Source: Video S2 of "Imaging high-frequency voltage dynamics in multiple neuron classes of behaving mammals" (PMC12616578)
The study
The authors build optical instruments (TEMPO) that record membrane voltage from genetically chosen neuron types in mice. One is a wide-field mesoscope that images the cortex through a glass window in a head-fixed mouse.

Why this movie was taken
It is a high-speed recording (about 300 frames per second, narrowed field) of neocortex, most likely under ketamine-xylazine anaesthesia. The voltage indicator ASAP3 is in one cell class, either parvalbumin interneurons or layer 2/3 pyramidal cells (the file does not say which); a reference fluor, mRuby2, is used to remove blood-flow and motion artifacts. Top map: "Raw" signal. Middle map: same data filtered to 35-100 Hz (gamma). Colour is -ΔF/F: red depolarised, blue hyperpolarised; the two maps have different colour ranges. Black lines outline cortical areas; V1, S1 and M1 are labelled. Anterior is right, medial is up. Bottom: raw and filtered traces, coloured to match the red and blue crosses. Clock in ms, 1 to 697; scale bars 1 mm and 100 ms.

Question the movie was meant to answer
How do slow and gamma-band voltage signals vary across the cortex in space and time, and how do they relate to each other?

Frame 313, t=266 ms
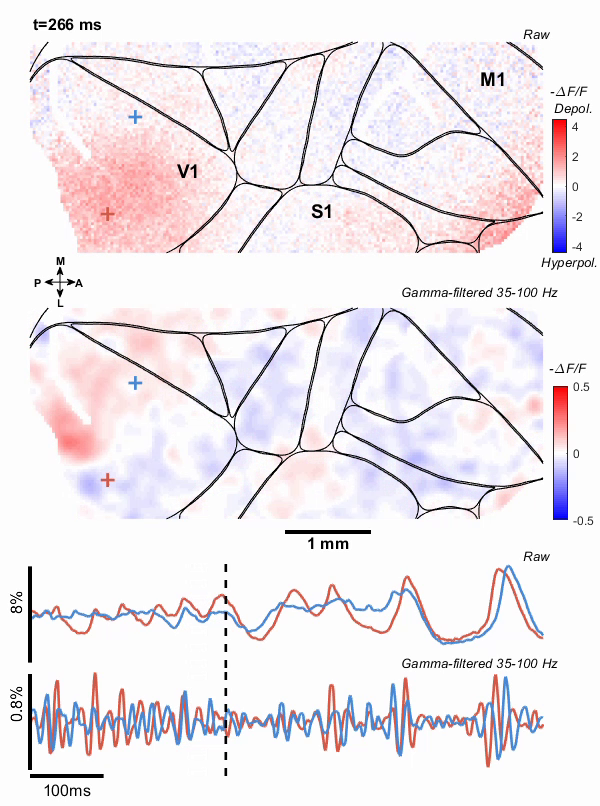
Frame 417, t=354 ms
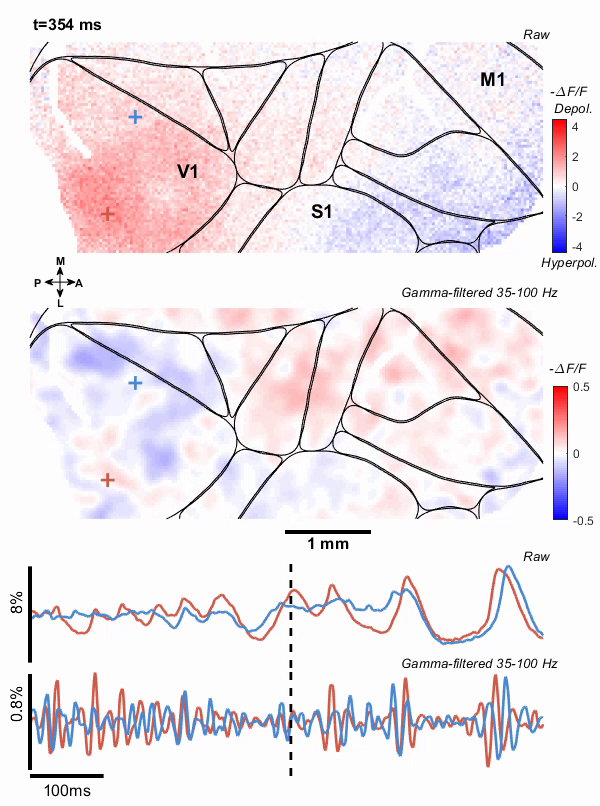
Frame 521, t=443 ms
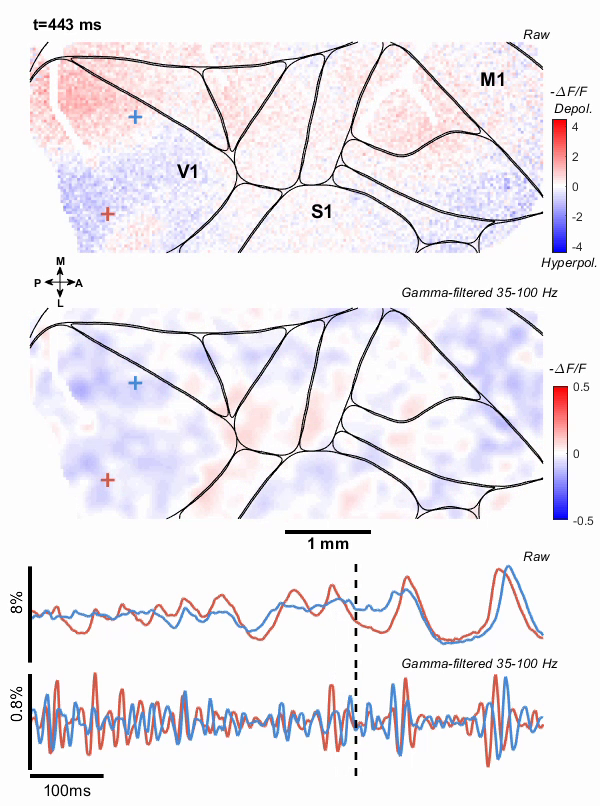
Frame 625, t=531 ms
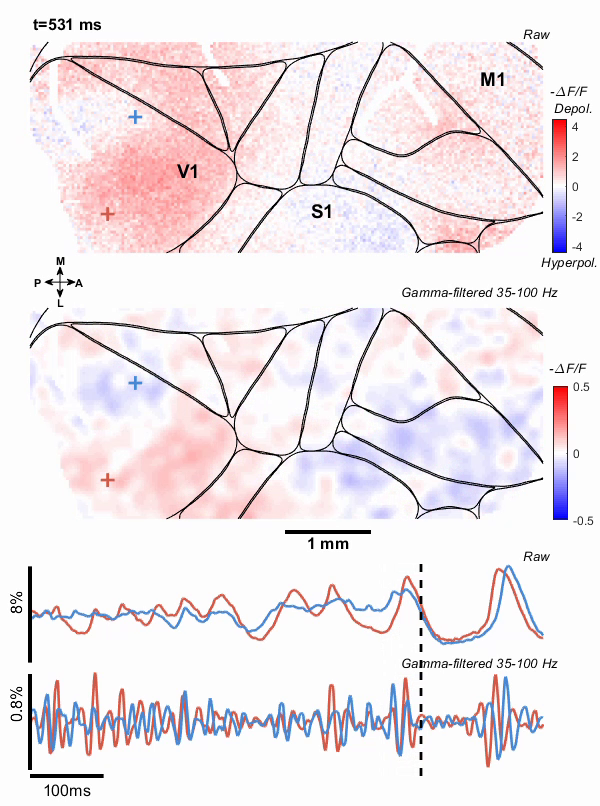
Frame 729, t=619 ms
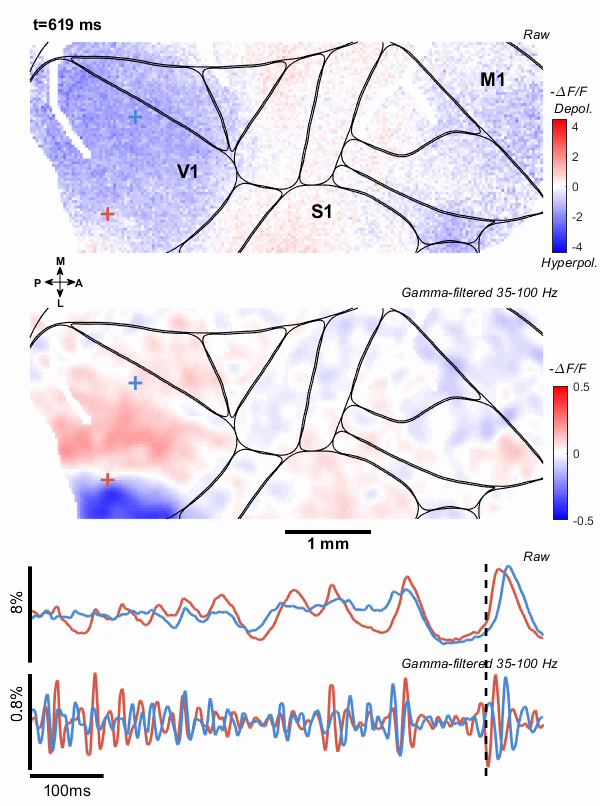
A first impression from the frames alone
A distant patch beside M1 hyperpolarises with V1's two main troughs while the cortex between stays near baseline. Seen: around 279-319 ms and again around 558-597 ms, deep V1 hyperpolarisation is accompanied by a weaker, separate hyperpolarised patch beside M1. Much of S1 and the intervening cortex stays near zero, and lateral S1 is depolarised at about 300 ms. The same patch is mildly depolarised with V1 at about 218 and 419 ms. A wave spreading only between neighbouring cells should not skip the cortex between. Inference: long-range corticocortical axons or shared thalamic or neuromodulatory drive may couple the two sites. The notes mention the second coincidence but not that it repeats. The patch overlaps a masked vessel-like line, so residual blood signal is possible.

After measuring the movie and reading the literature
Limb cortex shares only some visual-cortex dips
In one 0.7-second recording, a small area next to motor cortex dipped with visual cortex at 2 of its 3 clear dips but rose at the third and ignored its largest upswing, and the source paper already reports that such front-of-brain rhythms are not in step with visual cortex.

The tests that would decide this could not be run: the reference-channel map, averages over many trials, and another movie of the same state. Everything below rests on one 0.7 s clip from one mouse.

The first reader saw an area beside motor cortex turn negative with visual cortex twice. The two dips are real. Going forward from V1, the signal shrinks to a minimum about 1.7 mm away and grows again to a separate focus near 3 mm (-0.84% and -1.22%), at almost the same pixel both times. The outlines suggest limb somatosensory cortex.

Counting every clear event weakens the link. The area dips with 2 of 3 V1 troughs deeper than 0.5%; at the third, 471 ms, it is positive (+0.34%). It rises with 2 of 4 large V1 peaks and sits at zero during the largest, 648 ms. Across all 16 V1 turning points the signs agree 8 times, and between 330 and 500 ms the correlation is -0.15. The cortex between is not at baseline either: it follows V1 better (r 0.73-0.82) than the patch does (0.55-0.61). The mild joint depolarisations are shared by M1.

Some results favour coupling. The two deepest patch dips match the two deepest V1 troughs within 10 ms. Whole-clip r is 0.60, with circular-shift p=0.005, or 0.017 for the trough windows alone. Pure chance is therefore not comfortable, but a few slow cycles give these tests little weight.

The movie is most likely Video S3, an awake PV-Cre mouse after a visual stimulus, not anaesthesia: its vessel mask and window edge match Fig 5M. For this experiment the authors state that 3-7 Hz rhythms also arise outside visual cortex, such as in M1, but are incoherent with V1. Their V1-seeded maps, from more than four minutes of data, look close to zero in front. That is nearly the refuting test the first reader named. Separate work found V1 5-Hz bouts shared with retrosplenial cortex but not with barrel or motor areas. Figs S6 and S7 add no inter-area coupling.

I favour two mostly separate rhythms that aligned at two troughs (62%). Intermittent shared drive or long-range axons is the main rival (23%), then spread through parietal cortex (9%) and leftover vessel signal (6%); the second dip does weaken away from the vessel. The dips are seen; every cause is untested. What remains new is a small detail that the paper's unpublished single trials could check.

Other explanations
1. Intermittent shared drive (thalamus, arousal, movement) or long-range axons; about 23%. For: the four items listed as against my reading. Limb S1 voltage is known to track arousal, with correlation extending to V1 (PMC11209646), but on slower time scales. Against: opposite sign at 471 ms, no response at 648 ms. Axons and common drive cannot be told apart here. Running is not recorded in the clip; the paper reports the rate and size of visually evoked 3-7 Hz events did not differ between rest and running (Fig S7 legend).

2. Weak continuous spread through parietal cortex with a larger amplitude in limb S1; about 9% as sole cause. For: strips follow V1 at r 0.73-0.82. Against: the amplitude minimum between foci, no resolved lag (-2 to -3 ms), and at 471 and 648 ms the strips and patch diverge or both ignore V1's sign (strip1 +0.31 and +0.99; patch +0.34 and 0.00).

3. Residual blood or motion signal near the masked vessel; about 6%. Against: no steep fall from the vessel edge in trough 1 (-0.65 at 3-6 px, -0.53 at 30-45 px); main power 3-4 Hz rather than about 10 Hz. For: trough 2 does fall, from -0.79 at 10-15 px to -0.47 beyond 30 px, and the focus adjoins the vessel tip. The deciding mRuby2 map is absent.

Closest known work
Nearest: the source, PMC12616578 (opened): anterior and V1 3-7 Hz rhythms coexist and are incoherent; probably the same mouse. What is left is only a local detail: a limb-S1 focus joining 2 of 3 V1 troughs in one clip.
- PMC12894671 (opened in passages): awake cortex-wide voltage imaging; V1 5-Hz bouts shared with retrosplenial cortex, none notable in barrel or motor areas. Limb S1 is not named in the passages read.
- PMC9376099 (opened in passages): ECoG, flash-evoked 3-6 Hz waves from association cortex to V1. Long-range slow coupling, but a continuous wave rather than a separate focus.
- PMC11209646 (opened in passages): arousal-related voltage strongest in limb S1 and reaching V1; slower.
- PMC10790627 (abstract only): 4-8 Hz synchrony of V1 with LM, not AL.

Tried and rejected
First mask removed the strips between; redone. Patch leading V1 in trough 1 (-0.48 vs -0.04 at 272-285 ms): dropped, not seen in trough 2 (575-576 vs 571 ms). Frame noise: rejected (0.03%). Vessel artefact: made less likely, not excluded. My earlier wording 'chance-compatible' was withdrawn: shift tests give p 0.005-0.017. Ketamine-xylazine state: rejected by the Fig 5M match. Searches for a V1-limb-S1 motif found no direct match.

